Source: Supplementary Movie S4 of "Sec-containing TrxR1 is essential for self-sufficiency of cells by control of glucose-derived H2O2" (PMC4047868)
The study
The authors use immortalised mouse embryonic fibroblasts (MEFs) with or without the selenoprotein thioredoxin reductase 1 (TrxR1, gene Txnrd1), and knockout cells given back different TrxR1 variants, to test what the enzyme and its selenocysteine do in cell growth and survival.

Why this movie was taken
It is one of four time-lapse movies of cells grown singly, without cell-cell contact, on fibronectin-coated 80 × 15 µm micropatterns on glass, in high-glucose (25 mM) medium. Four lines were followed: parental Txnrd1 fl/fl, knockout Txnrd1 -/-, and knockout re-expressing either selenocysteine-containing TrxR1 or a selenocysteine-to-cysteine variant (U498C). The available caption does not name the line; by file order this is probably U498C, but that is unsure. Single field, differential interference contrast, 20× objective, no fluorescent marker. Images were taken every 30 min for 60 h; no clock or scale bar is printed, and many frames of this file look repeated, so its exact time span is unsure.

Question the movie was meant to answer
What happens over time to individual cells of this line when grown alone: do they divide, die, or do neither?

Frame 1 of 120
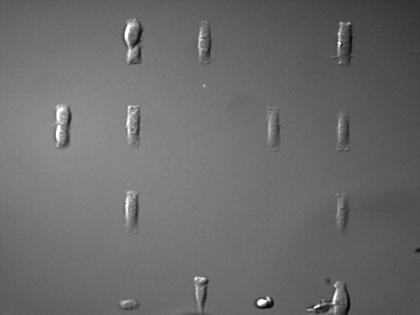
Mouse fibroblasts here live alone on adhesive islands: integrins grip the fibronectin strip, actomyosin pulls against those anchors, and the bare glass around it gives no hold, so each cell takes the strip's elongated rectangular outline. A fibroblast normally grows, rounds up for mitosis, divides and respreads; on a strip, the daughters must share one island. TrxR1 uses NADPH to keep thioredoxin reduced, which supports ribonucleotide reductase and peroxiredoxins, and so DNA synthesis and peroxide removal. With no neighbours, each cell must rely largely on its own redox defences, and the movie asks whether cells of this line, possibly U498C, then divide, die or do neither.

At the start most cells are attached and well spread, flat and low in DIC relief with granular cytoplasm, which argues that adhesion and tension are intact. A few strips differ. One carries two thick lobes meeting at a waist, and another a bulky body joined to a flatter part; these could be recent daughters or two cells seeded together, and one frame cannot separate the two. Near the lower edge, a compact, highly refractile body could be a mitotic, poorly attached or dying cell. Its neighbours there include tapered or irregular cells that do not fill a strip. No fate is decided yet.

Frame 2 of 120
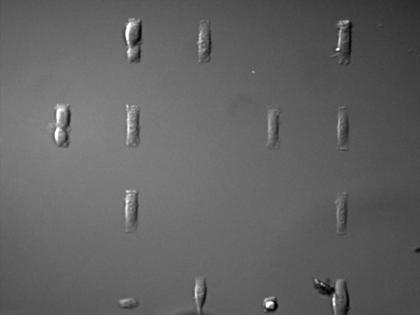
Most of the spread fibroblasts hold their strips over this interval, still flat and granular, so adhesion and contractile tension persist and none rounds up for mitosis. Their ends look crisper, but a small focus shift could account for that.

The two strips with paired bodies are remodelling. On one, the waist is more sharply drawn, the lower lobe is rounder, and small projections appear beside the junction. On the other, the smaller partner has become more compact. This fits two cells pulling and competing for one island, which slightly favours separate cells over one lobed cell, but does not show whether they are sisters.

Near the lower edge, the tapered cell has lost its thick end cap and become a smoother spindle, probably by redistributing cytoplasm as it adjusts its grip. The refractile cell is now nearly round, still without a cleavage furrow or clear fragmentation, so mitosis, weak attachment and early death all remain possible. The irregular material beside its neighbour has swung to a new position, suggesting a loosely tethered cell or remnant.

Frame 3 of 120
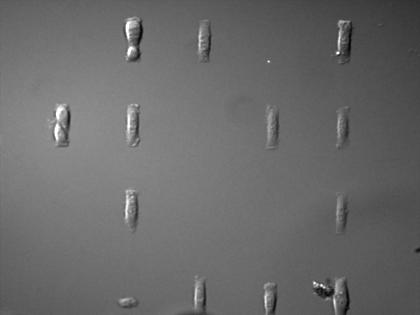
The compact, refractile cell near the lower edge has spread onto its strip, so its integrins now grip the fibronectin and its cytoskeleton has drawn it out into a flattened, elongated cell. Early death is now unlikely. Rounding through one nominal 30-minute step followed by rapid flattening fits either a late-settling cell or exit from mitosis; no furrow or pair of daughters is visible, and its far end lies outside the field, so I cannot count this as a division. Its tapered neighbour has also broadened to fill more of its strip.

On the paired strips, one pair now meets at an oblique boundary with its two bodies more equal in size, while the other keeps a bulky cell and a small, rounded partner, which strengthens the reading of two cells sharing an island.

Two other cells have narrowed at one end, probably releasing corner adhesions locally while remaining attached elsewhere. None of the spread cells rounds up.

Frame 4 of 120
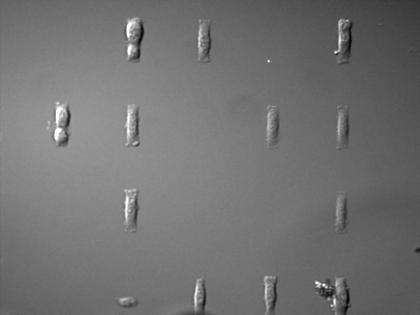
The two fibroblasts sharing each paired strip keep trading area, as expected if each pulls on its own anchors and pushes against its partner. On one strip, the oblique boundary has returned to a narrow waist, and the lower cell has rounded up. It looked rounder two frames ago and then respread, so reversible contraction fits better than mitosis, although a furrow in the next frames would change that. On the other strip, the small partner has done the opposite, loosening from a ball and spreading toward the strip's end. That argues against it dying.

Single cells are also regaining ground: the cells that had tapered at one end now have square ends again, so that narrowing was a passing retraction, probably followed by renewed actin-driven protrusion and adhesion at the corners. A bottom-row cell has extended a broad end along its strip, while its neighbour has narrowed into more of a spindle. I see no completed division or clear death.

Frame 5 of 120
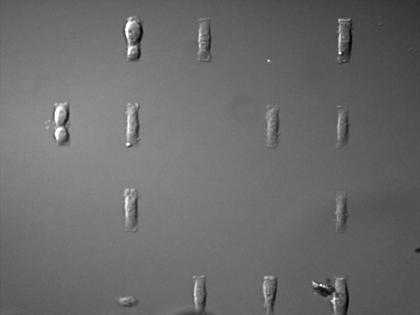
In the smaller pair, both fibroblasts are now contracted on the shared strip. The upper cell has drawn its cytoplasm into a smooth oval, leaving a thin footing at the strip's end, while the lower cell remains round and the waist between them is narrower. Actomyosin tension probably exceeds spreading here, with end adhesions still holding. The lower cell shows no furrow after another nominal 30 minutes, which leans further toward contraction than mitosis, though a mitotic arrest or delay could look the same. Two cells compacting together might also be early stress, but neither blebs extensively nor fragments.

In the other pair, the small partner has rounded slightly again, so its spreading in the last frame was not lasting.

Single cells stay flat and attached. Their activity is at the strip ends, where small protrusions appear and disappear at the corners, probably membrane ruffles or small blebs testing the edge of the fibronectin. No division or death is evident.

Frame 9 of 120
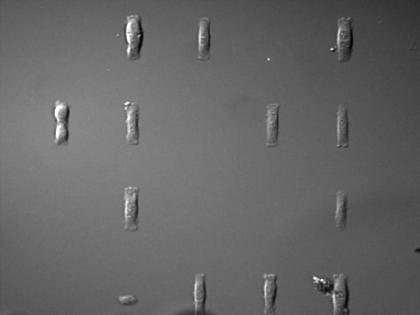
The upper fibroblast of the smaller pair probably entered and left mitosis here. It rounded up, became very refractile and widened across the strip beyond the fibronectin edges, then shrank back to a compact body with small blebs and respread within about two nominal hours. Rounding, stretching and quick respreading fit cortical tension followed by anaphase elongation and exit. However, I see no clear furrow or two separate daughters, so a failed division or a brief detachment with blebbing remains possible. Early death is less likely, because the cell regained its footing.

Its lower partner elongated again without dividing, which supports the earlier reading of reversible contraction. In the other pair, the small partner rounded, then flattened to the strip's end. The deep waist has largely gone, so the two are probably sharing the island with less tension at their junction.

The single cells keep spread bodies and change only at their ends, with none rounding or dying.

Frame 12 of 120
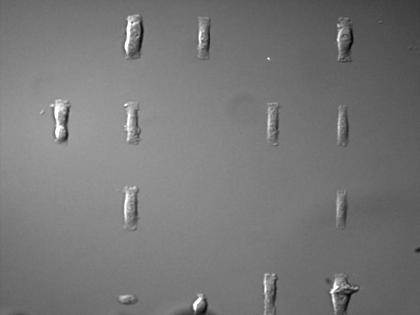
A single fibroblast at the lower edge has drawn in its spread body and rounded up, probably entering mitosis. It stayed elongated for most of the interval, then became a compact, refractile ball within one nominal 30-minute step, leaving a small cap toward the strip's end. Disassembly of focal adhesions and a stiffening cortex would produce this speed and shape, but sudden detachment or early death could too; no furrow or blebbing settles it.

In the smaller pair, the upper cell has lengthened and regained a broad footing while its partner rounds again. Still only two bodies share that strip, which weakens my earlier suggestion that the upper cell divided. The bulkier pair has lost its waist and now looks like one continuous thick body, so overlapping cells or a single large, lobed cell are both possible.

The granular clump has moved onto its neighbouring fibroblast and now lies across it, with projections off the strip. It is probably a sticky cell remnant, and the fibroblast beneath remains spread.

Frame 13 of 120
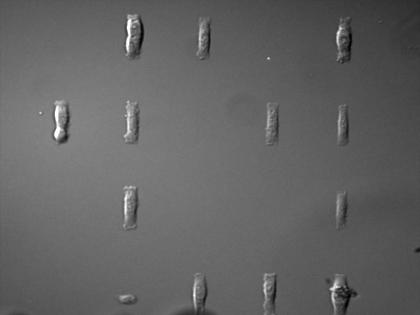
The fibroblast that rounded up at the lower edge has regained its grip and respread along its strip, so the early death I left open is now unlikely. It appears round in only one sampled frame, which limits that phase to under about one nominal hour. A quick mitosis could fit, but I see one continuous, thickened body with no furrow or second daughter. A transient contraction, or mitotic exit without cleavage, therefore fits at least as well, though a daughter beyond the field edge would be missed.

In the smaller pair, the lower cell has rounded further and the waist has sharpened, while the upper cell stays elongated on a thin end footing. This is probably another round of the same contractile exchange, with no third body. The bulkier pair shows a faint notch again, which slightly favours two cells over one.

The fibroblast beneath the clump remains spread, and the other single cells alter only their end protrusions.

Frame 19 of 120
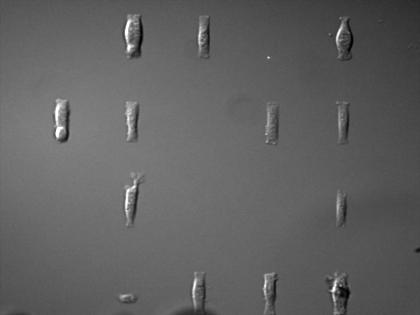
One lone fibroblast in the third row has begun reaching beyond its adhesive island. It filled its strip until the last two nominal steps, then sent a small process from one corner that became a branched projection past the strip's end, while its body slimmed into a spindle. Actin-driven protrusion is probably finding some grip on serum or cell-deposited matrix outside the pattern, and the rest of the cell is releasing its side adhesions as it polarises. A captured remnant, like the clump on the bottom-row cell, could look similar, but stepwise growth alongside body reshaping favours protrusion.

The upper cell farthest from the pairs has gathered its cytoplasm into a smooth central bulge between narrow, attached ends, either contraction or an early approach to mitosis.

In the smaller pair, the lower cell flattened and then rounded again, further supporting reversible contraction. The bulky strip's lower end blebbed briefly and now holds a compact lobe, favouring a second cell there. I see no completed division or death.

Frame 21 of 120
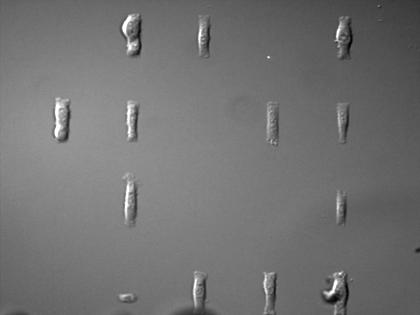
The lone third-row fibroblast is cycling its off-strip projection. The branched process withdrew within one nominal step as the cell broadened over its island, then a smaller feathery tuft appeared past the same end while the body slimmed again. This favours a living protrusion over a captured remnant, and suggests its grip beyond the fibronectin is weak.

The upper cell with the central bulge has not rounded up. It kept the bulge for one step, then relaxed into a flatter, uneven body with small side projections, so contraction now fits better than an approach to mitosis.

On the bulky strip, the lower lobe blebbed again, then a deep waist returned as the upper body swelled beyond the strip edge. This strengthens the two-cell reading; the swelling is probably contractile, though early mitosis remains possible. The smaller pair's lower cell has partly flattened.

The bottom-row clump has swung off its host as a curved, refractile lobe, so it could be a loosely attached cell rather than debris. No completed division or clear death is visible.

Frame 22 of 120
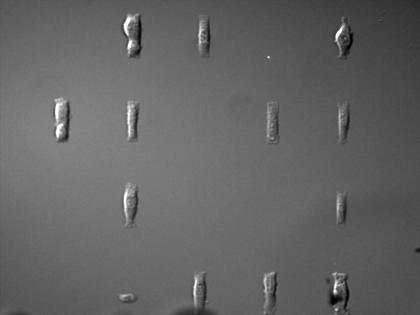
The upper fibroblast farthest from the pairs has contracted again: its cytoplasm is gathered into a broad central body held by two narrow, attached ends. The relaxation I described last time was therefore only a pause. Actomyosin is probably pulling its side adhesions free while the end anchors hold. Early mitotic rounding remains possible, but the retained footings and a round outline within the body that resembles an intact nucleus favour contraction in interphase.

On the bulky strip, the upper body has shrunk back toward the strip's width without rounding or cleaving, which weakens the early-mitosis option. In the smaller pair, the lower cell has rounded again beneath a sharper boundary, repeating its reversible cycle.

The third-row fibroblast has withdrawn its feathery tuft and broadened at that end while tapering at the other, more evidence that its off-strip grip is weak. The bottom-row clump has folded back against its host, which bulges but stays anchored. No division or death is visible.

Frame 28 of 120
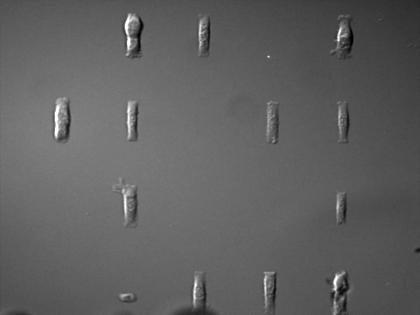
Two lone fibroblasts have now rounded fully, and one has very probably divided. On the bottom row, the cell carrying the clump became a bright, refractile ball for about two nominal steps, then appeared as two similar-sized, rounded bodies stacked along the strip with a clean gap between them, which are now flattening into an upper and a lower mass. Mitotic rounding, cleavage across the long axis and respreading fit this order. The granular clump lay to one side of the ball and then on the flank of the two bodies as a separate, rougher mass, so it does not account for either daughter. Without a DNA marker I cannot see the chromosomes part.

The upper fibroblast collapsed to a compact ball over two steps, then respread within one. My interphase-contraction reading was too confident: this could be mitosis, but I see no clear pair of daughters, and its quick recovery argues against death. It now extends a process off its strip.

The third-row cell's renewed branch has persisted for several steps, suggesting firmer off-pattern grip than I inferred. The smaller pair has flattened into one smooth outline, so its boundary is hidden or its two-cell reading is less secure.

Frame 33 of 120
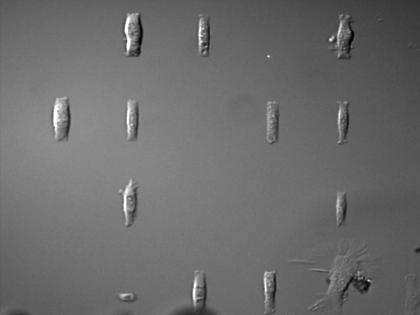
The upper product of the bottom-row division has escaped its island. Over two nominal steps it sent out lobes and flattened into a very thin, granular sheet several strip-widths across. It held that shape for about two more steps, then drew inward, leaving long, straight fibres around it. Rapid actin-driven spreading probably gripped cell-deposited matrix or a local defect in the non-adhesive surface, and actomyosin then pulled the edge back from its remaining anchors. That retraction argues against a lysed, flattened ghost. I can follow only this sheet and the refractile clump beside it; the second daughter may be under the sheet or on the part of the strip beyond the field edge. In the last two steps a faint, square-ended outline has also appeared on the next bottom-row island, so a very flat cell has probably spread there from outside the field.

The third-row fibroblast widened its branch into a fan while its opposite end tapered, then withdrew most of it and became a spindle, so its off-strip grip is again temporary. The upper cell's side process has shrunk to beads, and the bulky strip keeps only a faint waist. The other lone cells stay spread, without clear division or death.

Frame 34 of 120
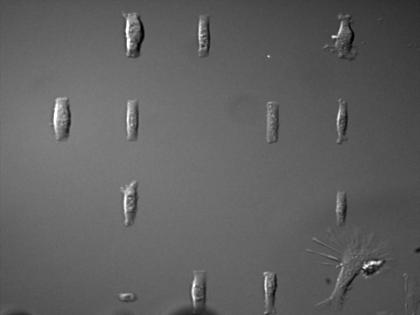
The escaped bottom-row fibroblast has polarised and is now crawling off its island. Within one nominal step, its broad sheet became a thin, ribbed fan that reaches toward the third-row cell, with the body narrowed behind it into a tapering tail. Actin polymerisation probably drives the fan while actomyosin pulls in the rear. The straight fibres around it now end in new places, so they are not just remnants of the earlier spread: some may be stiff protrusions, others retraction fibres left by a brief advance and withdrawal between frames. The refractile clump travels with the cell, so it is attached to it. The second daughter is still not in view, and only the strip's upper end lies inside the field.

The upper fibroblast that had rounded earlier is also probing beyond its strip, with ragged lobes around its lower end and a longer side process. This suggests weak off-pattern grip, or perhaps blebbing. The third-row cell's projection stays short, and the other lone cells remain spread, without clear division or death.

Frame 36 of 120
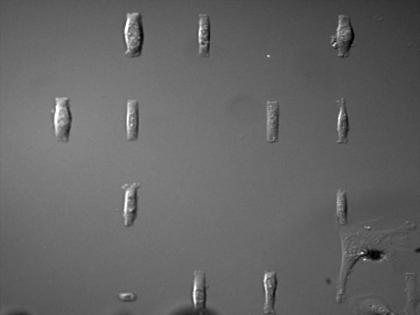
The escaped bottom-row fibroblast has crossed the gap to the third-row strip above it and is now stretched between separate anchors. Its ribbed fan first advanced to that strip's lower end, then became a thin sheet with a long arm to one side, while its narrow tail still reaches back toward its own island. The smooth, concave edges suggest actomyosin tension between fixed adhesions. Most of the straight fibres have gone, so they were temporary protrusions or retraction fibres. The neighbour stays spread, but the apparent contact means these two cells may no longer be isolated. The clump remains attached, its dark look probably reflecting thickness or tilt rather than proving death.

A thin, spread cell with a granular centre has pushed into view below the tail at the field edge. It lies beside the hidden end of the strip where the division took place, so it could be the second daughter spreading off the same island, but an immigrant from outside the field cannot be excluded.

The upper fibroblast has withdrawn its ragged lobes, and the bulky strip briefly extended and retracted a corner lobe, indicating weak off-pattern grip. No cell rounds up or clearly dies.

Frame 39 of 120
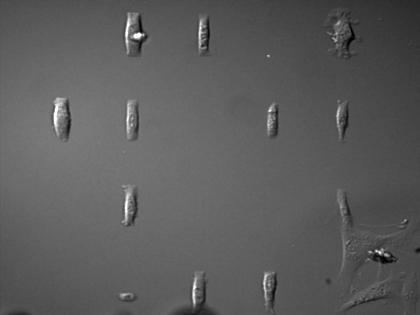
The escaped fibroblast is now coupled to its third-row neighbour and probably pulling on it. Within one nominal step that neighbour narrowed and its lower end swung off its strip into the escaped sheet, where it has stayed. Actomyosin tension through new cell-cell contacts would do this, although the neighbour may also be crawling out along the sheet. The lower-edge cell has spread as well, with thin strands reaching the escaped cell, so this corner no longer tests cells in isolation.

The upper fibroblast with the side process has pushed ragged lobes off its strip for two steps and now flattens around its whole margin. That resembles the earlier escape, but blebbing before death remains possible.

The bulky top-row strip, which I have read as two cells, gained a small, refractile body at its side in one step while the rest became flatter and more like a single fibroblast. Its second cell may have rounded up or died, although a landed remnant would look similar. A single second-row cell that had filled its island evenly has shortened by about a sixth in the last step and become thicker and more refractile. It is either contracting, beginning to round or under stress. I see no confirmed division or death.

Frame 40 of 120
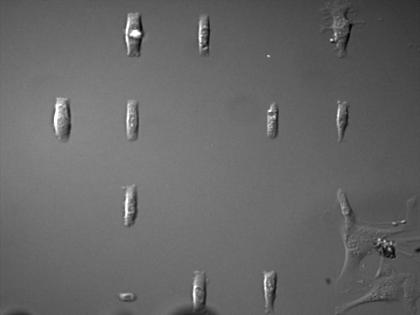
The upper fibroblast is changing from spreading all round to polarised protrusion. Its lower end has tapered back onto the strip, while ragged, thin lobes and spikes now fan out past its upper end. Actin is probably pushing at one pole while actomyosin draws in the other. This one-sided reshaping makes the blebbing death I left open less likely, and its off-pattern hold still looks provisional.

In the corner, the escaped fibroblast stays joined to its third-row neighbour and has extended several straight fibres toward the field edge, while the lower-edge cell has broadened beneath it. Concave margins around the gap between them suggest tension across shared contacts. The clump has compacted but remains attached.

The refractile body on the broad top-row fibroblast has moved from its side to over its middle, which favours a loosely attached remnant or rounded cell on its surface. The shortened second-row cell has not rounded up. No division or death is evident.

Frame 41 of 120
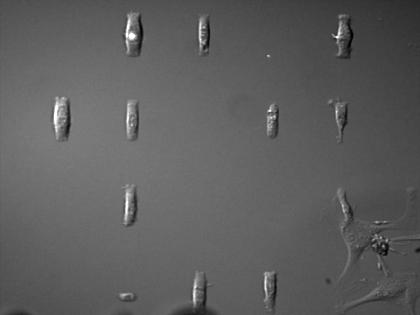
The upper fibroblast has withdrawn its excursion and regripped its own island. Within one nominal step it pulled in the ragged fan at its upper end and became square at both ends, with a bulging middle and one short side process. Quick retraction followed by full respreading supports weak off-pattern adhesion pulled in by actomyosin, and makes dying by blebbing unlikely. It has probed and withdrawn before, so this may be a pause.

The second-row cell beneath it is now polarising: its upper end is broad with a small lobe past the corner, while its lower end has thinned to a tail that keeps a small foot. It is probably releasing side adhesions at the rear while still anchored at the tip.

In the corner, the escaped fibroblast's curved arm now ends about where the next third-row island should lie, so it may have found fibronectin there. Its link to its neighbour holds.

The refractile body on the broad top-row cell has become rounder but stays in place. No division or death is evident.

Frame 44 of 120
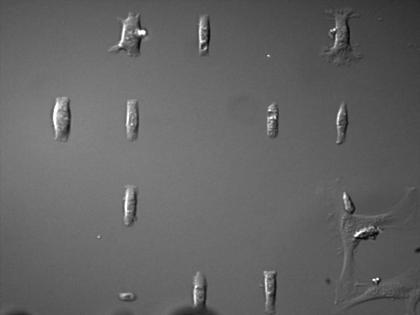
The third-row fibroblast is losing its island to the escaped cell. It shortened at each step from a long rod to a compact, refractile wedge, while a thin granular sheet spread beside and beneath it, apparently from the escaped fibroblast. That cell has probably taken over the adhesive area, leaving its neighbour perched on top or poorly anchored; early death is possible, but it does not bleb or fragment. The straight fibres reaching toward the field edge withdrew within one step, and the clump then flattened against the sheet. Small refractile fragments now lie near the lower-edge cell, perhaps shed from the clump or its fibres.

The single second-row cell that shortened earlier has not respread. Its body has turned coarse and banded, with a bright bar beside a dark gap, and its outline barely changes between frames. Shrinkage with loss of movement makes it the strongest candidate so far for a dying cell, though vacuolation in a live, contracted cell is possible.

The upper fibroblast has resumed probing, with ragged lobes past both ends, mostly in the last step. The broad top-row cell has pushed out a corner process over two steps as its refractile passenger slid to the opposite side, so it too is probing off-pattern. The neighbouring second-row cell lost its leading lobe and became a spindle, so its polarity was temporary. Nothing clearly divides.

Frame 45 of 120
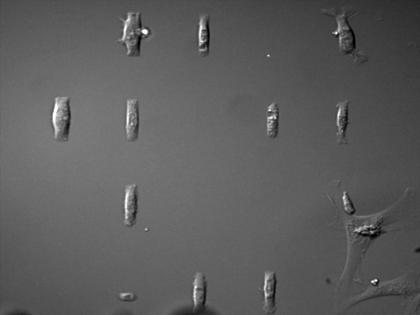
The cells that had reached off their islands are mostly pulling back, so actomyosin contraction is probably overcoming weak off-pattern adhesion. The broad top-row fibroblast has withdrawn its long corner process to short spikes and squared off its lower end. The upper fibroblast has lost most of its lower ragged fringe within one nominal step. Its thickened body now bows to one side, with a thin lobe trailing at the lower end and spread lobes still holding at the upper end.

In the corner, the escaped fibroblast has drawn its flank inward, leaving fine fibres beside its third-row neighbour, which weakens the idea that it has taken over that island. The neighbour stays compact and has not respread, but shows no clear blebbing or fragmentation. The clump remains on the sheet, flatter and more granular, and could even be the escaped cell's thick central body.

The second-row spindle has broadened at its ends again, while the coarse, banded cell in the same row stays shortened and nearly motionless. Other lone cells stay spread, without division or clear death.

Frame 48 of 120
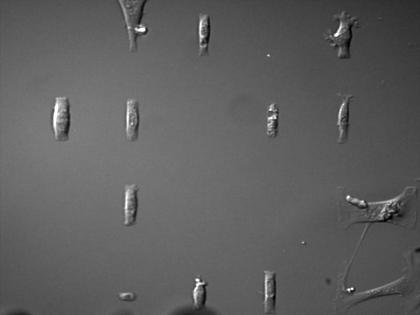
The escaped fibroblast has moved its weight off its original island and now spans two third-row strips. Its broad tail tapered over two nominal steps, then thinned within one to a long thread still held near the lower-edge cell: the rear is releasing while actomyosin reels it in. Its far end has squared off like a strip, supporting my guess that it found fibronectin there. Its near margin traces the neighbour's island, so I was too quick to weaken the takeover idea. The neighbour has swung crosswise with the sheet, still compact, and is probably carried passively with little anchorage left; its viability is unclear.

The broad top-row fibroblast is leaving too. It has stretched step by step past the field edge as a wide front, but a thin tail still holds its strip, so it could yet snap back. The upper fibroblast regripped with square ends for two steps, then extended ragged lobes again.

The shortened second-row cell has stayed coarse and refractile, its bands scarcely moving for several frames, which strengthens the case that it is dying or dead in place. A bottom-row fibroblast has shortened, with refractile beads at its withdrawing end. These could be blebs, early death or captured fragments. I see no division.

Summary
Each fibroblast grips a fibronectin island through integrins and pulls on it with actomyosin, so island edges set its shape. All 120 frames differ, so at 30 min each they fit the stated 60 h. Notes reach frame 48 (23.5 h); later frames were checked for outcomes.

Until about 10 h (frames 1–22), most lone cells stayed spread, while paired bodies on shared strips repeatedly contracted and relaxed. Brief roundings at frames 6–8 and 12 (2.5–5.5 h) ended in respreading without visible daughters. The upper cell rounded and respread at frames 23–25. A bottom-row cell rounded and very probably divided at frames 25–27 (12–13 h). One product spread off its island by frame 30 (14.5 h), reached the strip above by frame 36 (17.5 h) and pulled on its neighbour from frame 37. By frame 48 it spanned two islands, with its neighbour compact and displaced, and the broad top-row cell had stretched past the field edge. One second-row cell shortened by about a sixth at frame 39 (19 h), then turned coarse and nearly motionless.

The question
In this field most lone cells do neither at first; death comes later and division is rare. The one convincing division is at frame 27, where two similar-sized bodies lie beside the separate clump; the lower-edge cell seen from about frame 35 may be the second daughter or an immigrant. I found no second clear division. The coarse second-row cell collapsed to a small, refractile remnant by frame 60 (29.5 h) and stayed still, so it very probably died. A top-row cell and the left third-row cell became refractile balls by frames 84 and 88 (41.5 and 43.5 h), and another second-row cell by about frame 116. The bottom-row cell beaded at frame 48 stretched again later, so it was not dead then. These are judgements from shape without a viability marker, and contact from about frame 36 means some cells were no longer isolated.

The other movies bracket this one: in S2 nearly all cells collapse in place, while S1 and S3 end with many spread, motile cells. By file order S2 is probably the knockout, and Txnrd1 -/- MEFs are known to die at low density in high glucose because they clear glucose-derived peroxide poorly (PMC4921861). This field looks intermediate. Line identity is still inferred and there is one field per movie, so TrxR1's role cannot be settled here.

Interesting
First, the smaller pair's waist disappears at frame 26 (12.5 h) and is still absent at 48. It could mean overlap, fusion or failed cytokinesis leaving a binucleate cell; one of the pair had rounded and respread at frames 6–9. I am confident the outline changed, not why. Nuclear and membrane labels would tell, with DNA content.

Second, cells leave their islands. The bottom-row cell did so just after its division. The top-row cell stretched out at frame 48, snapped back at 49, then left by about 54. Secreted matrix, pattern ageing or a change of cell state could allow this. Escape also occurs in S1 and S3, so it is not peculiar to this line. Staining for deposited fibronectin, fresh patterns and integrin or myosin inhibition would separate the causes.

Third, the second-row cell shortened, turned coarse and stopped moving some 10 h before collapsing. Slow oxidative death could do this, but the cause is unseen. Live/dead dye with a peroxide sensor, with and without catalase or lower glucose, would test it.

